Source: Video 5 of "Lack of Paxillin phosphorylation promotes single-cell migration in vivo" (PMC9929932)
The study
The authors compare focal adhesions, the structures that link a cell to the extracellular matrix, in single migrating cells in culture and in living zebrafish larvae. They use ZMEL cells, a zebrafish melanoma line, and follow Paxillin, a core focal adhesion protein.

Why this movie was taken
It is the cell culture example for the measurements of Paxillin lifetime at single adhesions; a companion movie shows a cell transplanted into a larva. A ZMEL cell expressing zebrafish Paxillin-EGFP (no mutation) is plated in a culture dish and imaged live by spinning disc confocal at 28.5°C. Single panel, greyscale: brightness is Paxillin-EGFP. Each frame is a maximum intensity projection of z-slices at the cell's ventral surface. The red circle marks the punctum being followed (explained in the related figure, not in this caption). Images were taken every 30 s, for 1 h according to the caption; the file has only about 18 distinct frames, so the span shown is unsure. No clock is printed. Scale bar 10 µm.

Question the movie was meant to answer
How does the Paxillin-EGFP signal at one marked punctum behave over time in a cultured cell?

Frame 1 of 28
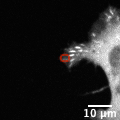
This melanoma cell grips the dish through focal adhesions, where integrins bound to matrix outside the cell are coupled to actin inside by proteins such as talin, vinculin and Paxillin. In other cultured cells, small adhesions form under a freshly extended lamellipodium; many soon disassemble, while those loaded by actin flow and myosin pulling elongate along the force and mature. Paxillin joins early and exchanges with a cytosolic pool, so local Paxillin-EGFP signal reports net gain or loss at the adhesion, and the time it persists gives its lifetime.

The cell is now anchored through at least two protrusions. In the one bearing the marked site, Paxillin is concentrated in streaks about 2–3 µm long, aligned roughly with the protrusion's axis, as expected of mature adhesions under tension. The other protrusion carries its own cluster, and the arched, adhesion-poor edge beneath the marked protrusion is probably drawn taut between anchored regions. A thin process from that edge may be a retraction fibre. Diffuse cytoplasmic Paxillin fills the thick cell body and is weaker over the nucleus.

The marked site lies at the protrusion's tip, ahead of the bright streaks, and holds only faint signal: probably an adhesion not yet assembled or just beginning, though one frame cannot exclude a fading one.

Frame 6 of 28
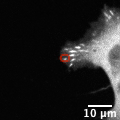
The cell is assembling a new adhesion at the marked site: a compact Paxillin punctum stands out by frame 4 and is still there at frame 6. This supports assembly over the fading alternative. It lies near the protrusion's tip, ahead of the older streaks, where new adhesions would be expected. A second small streak forms nearby. The older bright streaks stay nearly fixed relative to the dish while the cell changes shape around them, as expected of anchored adhesions.

Thin, Paxillin-poor lamella spreads along both flanks of this protrusion, probably by actin polymerisation, filling the notch toward the other protrusion and part of the arched edge below. The isolated adhesion in that notch fades even as membrane advances past it, suggesting turnover as the edge moves on.

Meanwhile, the arched edge beside the cell body withdraws by roughly 1–2 µm, and its thin process dims and narrows, which strengthens the retraction-fibre reading.

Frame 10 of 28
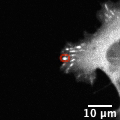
The marked adhesion is growing: Paxillin is joining it faster than it leaves, so the faint punctum becomes one of the brightest in the protrusion by frame 9 and stays strong at frame 10. It gains signal with little displacement, as expected of an adhesion fixed to the dish and reinforced in place, probably by actomyosin pulling. Just behind it, the neighbouring streak shortens and dims, and the long rearward one fades, so the gain is local rather than a cell-wide brightening. New streaks beside the tip suggest adhesion is being renewed toward the front.

Lamella on the lower flank advances several micrometres by frame 9, then turns jagged at frame 10, with faint Paxillin spots and a spike that may be early attachments or points left by local retraction. In the notch, where the isolated adhesion was lost, the thin lamella has pulled back, consistent with weak anchorage. Diffuse Paxillin thickens at the protrusion's base as cytoplasm probably moves in, while the arched edge keeps withdrawing and its fibre thins.

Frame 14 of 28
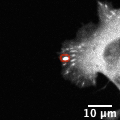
The marked adhesion is still maturing: Paxillin keeps accumulating while the adhesion lengthens modestly toward the cell body, to about 2–2.5 µm. Growth along the protrusion's axis with little overall displacement fits a firmly attached site loaded by inward actomyosin pulling. Its core is near display saturation, so enlargement is clearer evidence than brightness. Meanwhile, the bright adhesion on the upper flank steadily dims, and several neighbours weaken, although diffuse cytoplasmic signal persists. This suggests local disassembly rather than bleaching; load may be shifting to the marked site.

The lower-flank lamella recovers from its jagged state and spreads smoothly, with small Paxillin streaks beneath it, supporting the early-attachment reading. Lamella also refills the notch without obvious adhesions, so the earlier withdrawal was temporary. The nucleus edges about 1 µm toward the marked protrusion as cytoplasm fills its base.

The arch's inner corner fills while its farther edge retracts. Its fibre is now bent and brighter near its base, probably slack after losing tension rather than continuing to thin.

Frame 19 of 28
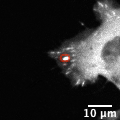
The marked adhesion has shifted from growing to holding: it stays fixed at about the same size, so Paxillin gain and loss are probably near balance, although display saturation could hide modest change. The cell's edge is now moving past it. A rounded lobe of lamella pushes ahead by frame 17, then narrows by frame 19 into a point about 5 µm beyond the earlier edge, with new Paxillin streaks aligned behind its tip. The row behind the marked site dims further, so adhesions are turning over around a persistent one.

Along the lower flank, two streaks strengthen by frame 17 as the lamella draws back to them, and the edge becomes more angular. Adhesions probably resist contraction there while unsupported membrane retracts. The notch lamella also withdraws, leaving a fibre with a Paxillin spot. The spot brightens about 1.6-fold from frame 16 to frame 17 and keeps that level at frame 19, so the cell is probably reinforcing an adhesion on the fibre as the membrane leaves, rather than just leaving a remnant behind.

The nucleus advances roughly another 1 µm toward this protrusion, while the arch's fibre fades, consistent with detachment or resorption. The other protrusion extends a small side lobe.

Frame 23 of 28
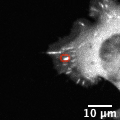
The marked adhesion passes from holding to net loss: it stays fixed to the dish, but its signal above the surrounding cytoplasm falls by over a third between frames 19 and 23. The loss is mainly at its front end, while the end toward the cell body stays bright. Paxillin is therefore leaving the front of the adhesion faster than it joins, while the diffuse cytoplasmic signal around it does not fall.

Ahead of it, the cell is reinforcing a newer anchor. The Paxillin streaks behind the pointed tip brighten, are still separate at frame 21, and merge by frame 23 into an almost continuous line about 5–6 µm long, probably adhesions aligned along a shared actin bundle under tension. Lamella spreads on both sides of this line, widening the point into a broad front.

In the notch, the Paxillin spot on the fibre brightens further by frame 20, while still ahead of the lamella; lamella then tents out to it at frame 21 and rounds past it by frame 23. This order suggests that the adhesion served as a foothold for renewed protrusion. In fibroblasts, adhesions on filopodial shafts likewise form first and are then overrun by the advancing lamellipodium (PMC4167701). The nucleus moves about 1 µm further toward this front.

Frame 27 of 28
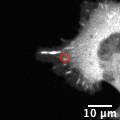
The marked adhesion is now disassembling throughout: after its front end, its rear end dims at frame 24, and by frames 26–27 only a faint remnant is left, close to the level before the punctum formed. It fades in place rather than sliding. The aligned adhesions ahead brighten meanwhile, so bleaching cannot explain the loss. Its full cycle is now nearly visible, and the decline since frame 19 takes about as long as its growth did. In other cells, FAK/Src signalling (PMC2270904) and microtubule targeting (PMC11217342) promote disassembly, although in the second study adhesions slid inward as they dissolved; none of these factors is visible here.

The line of adhesions ahead reaches about 8 µm. Its older part strengthens in place, and a new streak assembles in front of it from frame 24, so the line lengthens by addition at the leading end; it is probably taking over traction. Flanking lamella first draws back around it, then a narrow lobe spreads beyond its tip. The lower flank fans out by up to about 3 µm over new radial streaks and largely holds.

Thicker cytoplasm fills the notch, merging its lamella with the other protrusion, but the foothold adhesion stretches, then dims as the edge retreats to it, so its support was temporary.

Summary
This melanoma cell advances by repeatedly building, loading and dismantling adhesions that stay fixed to the dish while the cell moves past them. Times are frame numbers, because the real interval is uncertain. At frame 1 the marked site, at the protrusion's tip, held only faint Paxillin. A punctum assembled by frame 4, brightened by frames 9–10 and lengthened toward the cell body by frame 14, consistent with reinforcement under actomyosin pulling. It then held through frame 19, lost Paxillin from its front end by frames 20–23, and faded in place to a faint remnant by frames 26–27.

Meanwhile thin lamella spread and withdrew repeatedly around more persistent adhesions. The row behind the marked site dimmed one adhesion after another, starting at about frames 7–10, while the marked site was still growing. New streaks ahead of it merged by frame 23, and with a further streak added in front reached about 8 µm by frame 27, probably taking over traction. The nucleus moved about 5 µm toward this front, and the arched edge retracted. Adhesion was thus renewed forward while older sites were lost; actin and force were not imaged.

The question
Paxillin at the marked punctum rises, holds and then falls without appreciable sliding: near background at frame 1, distinct by frame 4, strong by frames 9–10, largest around frames 14–19, down by over a third at frame 23, and close to its starting level at frames 26–27. The fall (frames 19–26) takes about as long as the main rise (frames 6–14); it is not faster than the hold. Stable or rising cytoplasmic signal and brightening adhesions ahead argue against bleaching.

The movie answers clearly for the sequence, partly for kinetics. The punctum lasts from frame 4 to about frame 26, or 15 intervals between distinct images: about 7.5 min if they are 30 s apart, or about 50 min if the 18 images span 1 h. The first is more likely, because the companion culture FRAP video keeps almost all the images its caption implies, so this file is probably an excerpt of the 1 h recording; without a clock this is not settled. Saturation hides the true peak, and complete loss is not shown. One adhesion cannot establish a typical lifetime.

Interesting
1. Neighbouring adhesions turn over out of step: in the row behind, some dim from frames 7–10 and others only from about frame 14, while the marked site grows and persists; then it fades as the line ahead strengthens. The timing is clear; load transfer is a guess. Traction force microscopy, or laser-cutting the front line to see whether the marked site survives longer, would test it.

2. Separate streaks become a nearly continuous line about 8 µm long (frames 19–27), the last part by a new streak added in front, possibly adhesions templated on one actin bundle. I am confident of the elongation, less so of the cause. Co-imaging F-actin, with formin or myosin inhibition, would test it; super-resolution would show whether the streaks truly fuse.

3. A Paxillin spot on a fibre in the notch brightens from frame 16 to frame 20 before lamella returns around it at frames 21–23, then dims at frame 27. Filopodial shaft adhesions in fibroblasts are overrun by lamellipodia in the same order (PMC4167701), so such spots may guide re-protrusion, but this is one case and could be coincidence. Tracking many such spots, or ablating them before the edge returns, would test it.

